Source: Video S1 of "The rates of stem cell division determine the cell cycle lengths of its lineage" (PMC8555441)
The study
The authors estimate how long germline stem cells (GSCs) and their transit-amplifying progeny take to complete each cell cycle, combining counts from fixed tissue with short time-lapse recordings, and test what altering cell-cycle regulators does.

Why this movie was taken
The calculation needs a measured M-phase duration. Testes from 4-day-old adult flies were dissected and imaged ex vivo by confocal microscopy in supplemented Schneider's medium. Genotype: nosGal4vp16>UAS-histone-RFP; Jupiter-GFP, a control background without cell-cycle perturbation. Red: histone-RFP, nuclei of GSCs and their progeny. Green: Jupiter-GFP, microtubules. Single panel showing the testis tip; asterisk, the hub (stem cell niche). Arrowheads mark centrosomes of the followed GSC; a yellow circle marks a nucleus whose size the authors assess. Printed clock (read as h:min) runs 00:00 to 01:15 over 16 frames, about 5 min apart. Scale bar 10 µm.

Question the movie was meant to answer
How do the microtubules and nucleus of a GSC beside the hub change over time, and can the start and end of M-phase be timed from them?

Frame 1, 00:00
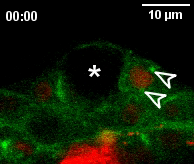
The germline stem cell (GSC) being followed sits against the hub, the cluster of somatic cells that forms its niche, and it is still in interphase or at most entering prophase. Its histone-RFP fills a rounded nucleus about 5 µm across that largely excludes Jupiter-GFP, so the nuclear envelope is probably intact, and its microtubules form a cytoplasmic network with no spindle. The two marked centrosomes lie about 5 µm apart at the nuclear edge, one a bright focus on the side away from the hub and the other fainter. They have therefore already separated. That fits G2 but dates the cell only weakly, because in female GSCs centrosomes separate within minutes of telophase [PMC8489027].

From other work, hub signals keep attached GSCs undifferentiated. A GSC usually holds one centrosome near the hub while the other moves to the opposite side, so the spindle forms perpendicular to the niche and one daughter is displaced to become a gonialblast. Here neither centrosome clearly faces the hub in this plane, so orientation may be incomplete.

The hub lacks histone-RFP, as expected from the germline nos driver; neighbouring germline nuclei also look interphase. The movie tests whether microtubule nucleation at the centrosomes, loss of the nuclear boundary, spindle assembly and nuclear re-formation can mark the start and end of M-phase.

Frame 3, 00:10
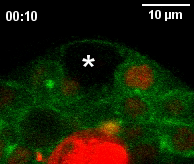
The GSC has still not entered visible M-phase: its histone-RFP stays in one rounded, bounded nucleus and no spindle has formed. It is probably in late G2 or early prophase. At 00:05 its two centrosomes sit at nearly opposite edges of the nucleus, about 6 µm apart, so they have probably moved a little farther apart. By 00:10 only the one on the side away from the testis tip is clear, and the other has probably left the optical plane. Their 00:05 axis runs roughly along the hub surface, so this plane still shows no centrosome clearly facing the niche.

The nucleus now measures roughly 6 by 5 µm. This could be G2 or prophase swelling, but neighbouring nuclei coming in and out of view show that the focus shifted. Its histone-RFP is slightly uneven, too weakly to establish condensation.

Across the hub, a microtubule streak becomes a compact dot between two nuclei. It might be a midbody linking a recently divided pair, though refocusing could also explain the change.

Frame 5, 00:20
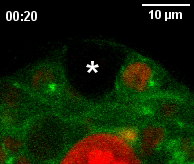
The GSC is still before nuclear envelope breakdown, and a centrosome now sits nearly opposite the hub. The single clear microtubule focus was on the side of the nucleus away from the testis tip at 00:10 and is about 4 µm round the nuclear edge by 00:20, most of that change falling between 00:10 and 00:15. If it is one centrosome, dynein pulling on its astral microtubules could have moved it. But the cell has two, only one is clear in each of these frames, and nothing links them, so its partner may equally have come into the plane. Rotation of the cell or tissue could also contribute.

If the other centrosome is near the niche, the pair would be approaching the usual perpendicular axis. A faint Jupiter-GFP streak on the hub-facing side could mark it, but might equally be cortical microtubules.

The nucleus stays rounded, about 6 µm across, and bounded. A histone-poor patch, probably the nucleolus, is visible, and neither clear condensation nor a spindle has appeared, so late G2 or early prophase still fits and M-phase timing cannot start yet.

Across the hub, the dot fades and returns beside a nucleus, so it could be a centrosome rather than the midbody I suggested.

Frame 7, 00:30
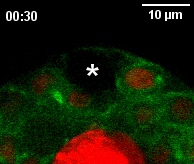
The GSC now shows two centrosomes lined up perpendicular to the niche while still before nuclear envelope breakdown. At 00:25 one marked focus lies at the hub interface and the other on the opposite side of the nucleus, about 5.5 µm apart. This supports the hub-facing centrosome I could only suspect at 00:20. In other work, E-cadherin junctions with the hub and cortical Apc2 help hold that centrosome, preparing the axis before the spindle forms [PMC2930853].

By 00:30 the distal centrosome sits slightly off the nuclear edge, and a Jupiter-GFP crescent faces the hub. The nucleus is oval, about 6 by 4.5 µm, along this axis. Astral pulling could explain both, but so could a different optical plane. At 00:25 histone-RFP is patchy and the nuclear area holds nearly as much Jupiter-GFP as the cytoplasm; by 00:30 histone-RFP is even and Jupiter-GFP is clearly excluded again. A reversal this complete probably reflects a different section through the nucleus rather than condensation or a leaking envelope. With no spindle and a bounded nucleus, M-phase still has no visible start.

Across the hub, a 3 µm microtubule streak between two nuclei revives the midbody interpretation, though the second nucleus may simply have come into focus.

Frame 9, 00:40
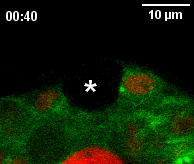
The GSC keeps one centrosome at the niche and is still in late G2 or early prophase, with no sign yet that its nuclear envelope has opened. The hub-facing focus, faint at 00:35, is compact and bright at 00:40, right at the hub interface. It is no stronger than either centrosome has looked in its best earlier frames, so better focus explains it as well as centrosome maturation does. The distal centrosome sits on the nuclear edge at 00:35, about 6 µm from its partner and somewhat to one side of its 00:30 position, then leaves the plane. The hub-side centrosome thus looks anchored while its partner may still shift.

Histone-RFP shows clumps and gaps toward the distal edge in both new frames, but it is no brighter and no patchier overall than at 00:05–00:25, so condensation is not established. The nucleus remains oval, about 6.5 by 4.5 µm, and bounded. It still excludes Jupiter-GFP, though less sharply at 00:40, and there is no spindle, so M-phase still has no clear start.

Across the hub, the streak persists at 00:35, favouring a midbody or similar intercellular bridge. It disappears at 00:40 along with one adjoining nucleus, so the changed plane probably explains its loss.

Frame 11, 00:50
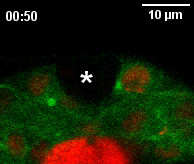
The GSC is probably in late G2 or prophase, and the microtubule array at its niche-side centrosome has enlarged. The compact hub-facing focus of 00:40 has become a patch about 2 µm long, flattened against the hub at 00:45 and of roughly twice the area; at 00:50 it is shorter and rounder, but no larger or brighter. Two frames of a bigger patch make real growth plausible, although a better section through the array could add to it. In other cells, centrosomes recruit γ-tubulin before mitosis and nucleate more microtubules; that would fit here. The distal centrosome is not clear, so the spindle axis cannot be checked.

Histone-RFP now keeps bright clumps at the nuclear edge away from the testis tip, beside a histone-poor area that is probably the nucleolus. These may be condensing chromosomes, or simply perinucleolar heterochromatin, since the nucleus as a whole has not brightened. The nucleus is rounder, about 6 by 5.5 µm, perhaps from swelling or a changed section. Jupiter-GFP is excluded from it only weakly by 00:50, reaching about nine-tenths of the cytoplasmic level compared with about seven-tenths at 00:30. The boundary is still there, so the envelope has probably not broken down, but it could be starting to leak.

Across the hub, a bright dot again lies between two nuclei, consistent with a midbody, although a centrosome remains possible.

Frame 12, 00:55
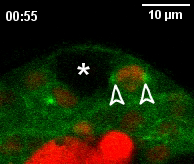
The GSC now shows both centrosomes on opposite sides of a nucleus that no longer excludes Jupiter-GFP, so it is probably in late prophase, close to or at the opening of its nuclear envelope. One centrosome abuts the hub and the other lies directly opposite, about 7 µm apart compared with 5.5 µm at 00:25. The perpendicular axis has therefore been kept or restored. The distal array is broad, nearly twice the area of its compact focus at 00:35, suggesting maturation. The hub-side array is weaker than at 00:50, most likely because less of it lies in this plane.

Jupiter-GFP inside the nuclear area now about matches the cytoplasm, continuing the rise since 00:30. It does so in both the histone-rich half nearer the testis tip and the dimmer half, as expected if the envelope is becoming permeable; in female GSCs the mitotic envelope becomes permeable without fully breaking down [PMC8489027]. The nucleus looked almost as mixed at 00:25 and then recovered, so the section alone could mimic this, and neighbouring nuclei show that the plane shifted. The clumps seen at 00:50 are no longer distinct and histone-RFP is not brighter, so condensation is not yet shown. No spindle fibres cross the nucleus, so M-phase may be starting but is not yet securely timed.

Across the hub, the bright dot persists between two nuclei.

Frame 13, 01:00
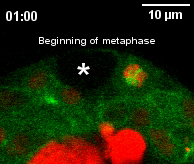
The GSC has now entered M-phase: microtubules are assembling among condensed chromosomes in the former nuclear space. Within 5 min, Jupiter-GFP there goes from about the cytoplasmic level to twice it, concentrated in a strong band between the chromosomes. Histone-RFP becomes roughly 1.4 times brighter and gathers into a clumped cluster 5 µm long, covering about 15 µm² instead of the 20 µm² of 00:55. This is the first clear sign of condensation. The nuclear envelope must by now be permeable, so an envelope already opening is a likelier reading of the mixed signal at 00:55.

The authors mark this as the beginning of metaphase. In this plane, the chromosomes form no clear plate and no bipolar spindle is resolved, so prometaphase also fits. The two polar arrays are no longer distinct, either because their microtubules are being drawn into the spindle or because the plane changed. The band lies oblique to the hub, so it cannot confirm that the perpendicular axis persists.

Onset can now be timed to about 00:55–01:00, within the frame spacing.

Across the hub, the dot is again a short streak between two nuclei, compatible with a midbody.

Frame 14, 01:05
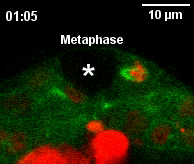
The GSC is now in metaphase, as the authors label it, with its spindle apparently anchored at the niche. In 5 min its histone-RFP clumps have drawn together into one compact mass, about 3.5 by 4.5 µm, slightly longer parallel to the hub interface; its area falls from about 15 to 10 µm² while it brightens further. Jupiter-GFP has shifted from a band among the chromosomes to a dense wedge about 2.5 µm long between them and the hub, probably the hub-side half-spindle converging on its pole. Two fainter microtubule prongs run from the wedge along both sides of the chromosomes, one reaching about as far as their distal edge. This supports a perpendicular axis, which the oblique band at 01:00 left uncertain, and makes prometaphase a good reading of that frame.

The prongs suggest a spindle enclosing the chromosomes, but no distal pole is resolved, probably because the spindle is tilted out of this plane. Bipolarity and a true plate remain unproven. The chromosomes have not separated, so anaphase has not visibly begun, about 5–10 min after onset.

Across the hub, the midbody-like streak persists. A new microtubule focus just deeper in the testis than the hub could be another germ cell's centrosome or simply have come into focus.

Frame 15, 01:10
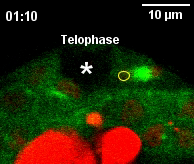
The GSC has segregated its chromosomes perpendicular to the niche and reached telophase, as the authors label it. The single chromosome mass of 01:05 has become two small histone-RFP bodies about 6.5 µm apart. The circled one is faint, under 2.5 µm across and beside the hub, while the other lies directly away from it. Anaphase therefore began and largely finished within 5 min, unseen between frames, and the perpendicular axis I inferred at 01:05 is now well supported.

A dense Jupiter-GFP mass about 4 µm long fills the space between the daughters, probably central-spindle microtubules being bundled; no cleavage furrow is resolved. The hub-side daughter stays in position to receive niche signals, while the displaced one would probably become a gonialblast.

Both nuclei remain far smaller than the 5–6 µm interphase nucleus. Both are also much dimmer than the metaphase chromosomes, although their chromatin should still be compact, so this plane probably only grazes them and understates their size. M-phase has lasted about 10–15 min so far, with nuclear re-expansion still to mark its end.

Across the hub, the midbody-like streak persists but now runs along a nucleus, so its identity remains open.

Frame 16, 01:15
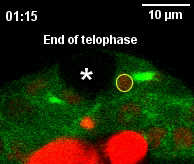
The GSC is leaving M-phase: its hub-side daughter is probably rebuilding an interphase-like nucleus while the microtubules between the daughters are squeezed into a bundle. The circled nucleus grows from about 2.5 to 3.5 µm across in 5 min, and its histone-RFP now fills a rounded area with little Jupiter-GFP. This fits chromatin decondensation and import through a re-formed envelope. But its histone-RFP also becomes about twice as bright, whereas decondensation alone should dim it, so a deeper section probably accounts for part of the apparent growth. The distal nucleus is barely in plane, so its re-expansion cannot be judged.

The central Jupiter-GFP mass narrows from about 3 to under 2 µm while staying 4–5 µm long, probably because a contractile ring is compacting the central spindle. No furrow or abscission is visible. In other work, GSC daughters are still connected in the next S phase [PMC4391501].

The authors mark the end of telophase here, so M-phase lasted about 15 min, with an uncertainty of roughly 5 min from frame spacing.

Across the hub, the compact streak again lies between two nuclei and resembles this bundle, favouring a midbody from an earlier division.

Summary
The hub holds germline stem cells (GSCs) in its niche, and a GSC that divides perpendicular to it keeps one daughter there and displaces the other. From 00:00 to 00:50 the followed GSC stayed in G2 or prophase with a bounded nucleus. Its separated centrosomes did not clearly face the hub at first; by 00:25 one lay at the hub and the other opposite. The hub-side microtubule array was enlarged at 00:45–00:50, and the distal one was broad at 00:55. Jupiter-GFP in the nuclear area rose from about 0.7 of the cytoplasmic level at 00:30 to parity at 00:55, when the envelope was probably opening, though a similar reading at 00:25 reversed. By 01:00 microtubules ran among condensed chromosomes. At 01:05 the chromosomes formed one compact mass, with a dense hub-side half-spindle sending prongs along both sides. By 01:10 they had separated about 6.5 µm, perpendicular to the hub. At 01:15 the central microtubules had narrowed into a bundle and the hub-side nucleus looked larger. Shifts in optical plane limit the details, and abscission was not seen.

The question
Partly, though the timing is good to about one frame. The GSC's microtubules change from a cytoplasmic network with compact foci to broader polar arrays (00:45–00:55), spindle microtubules (01:00–01:05), then a narrowing bundle between daughters (01:10–01:15). The clearest start is 00:55–01:00: Jupiter-GFP in the nuclear space doubles and histone-RFP brightens about 1.4-fold as the chromosomes compact. From the authors' metaphase label at 01:00 to end of telophase at 01:15, M-phase lasts about 15 min, give or take 5. Prophase onset is not resolved. The end is softer: the circled nucleus grows from about 2.5 to 3.5 µm but also doubles in brightness, so part of that growth is probably a deeper section, and its distal sister is barely in plane. One cell cannot show variability.

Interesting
1. A bright microtubule streak or dot recurs between two germline nuclei across the hub through 01:15. It is probably a midbody in a GSC–gonialblast pair whose abscission is slow. In another recording of this genotype, a cell beside the hub divides and its telophase bundle becomes just such a dot between the daughter nuclei, still present 30 min later. Fairly sure; a centrosome is possible. Test with Pavarotti or anillin markers and z-stacks.

2. The GSC's centrosomes aligned with the hub by 00:25, about 30 min before visible M-phase entry, after appearing misoriented. GSCs have a centrosome orientation checkpoint that blocks mitosis until alignment, and hub-side docking at the Bazooka patch peaks in late G2 [PMC4391501]; this cell may have been released by it. Low confidence, because focus shifts could mimic movement and the two centrosomes cannot be followed individually. Test by volumetric imaging of a centrosome marker, with and without Bazooka or Par-1 depletion.

3. Very bright, rounded histone-RFP bodies, some larger than nearby germline nuclei, lie deeper than the hub. Their outlines change, partly with the plane; one about 8 µm wide first appears at 00:55. They may be dying germ cells: spermatogonia die spontaneously near the tip of nearly all adult testes, often as large clumps of a whole cyst [PMC9205596]. This would matter if cell counts are used to infer cycle lengths. The bodies are clear, but their identity is uncertain: autofluorescence or high expression could explain them. Test with TUNEL or LysoTracker, Vasa staining and driver-free controls.

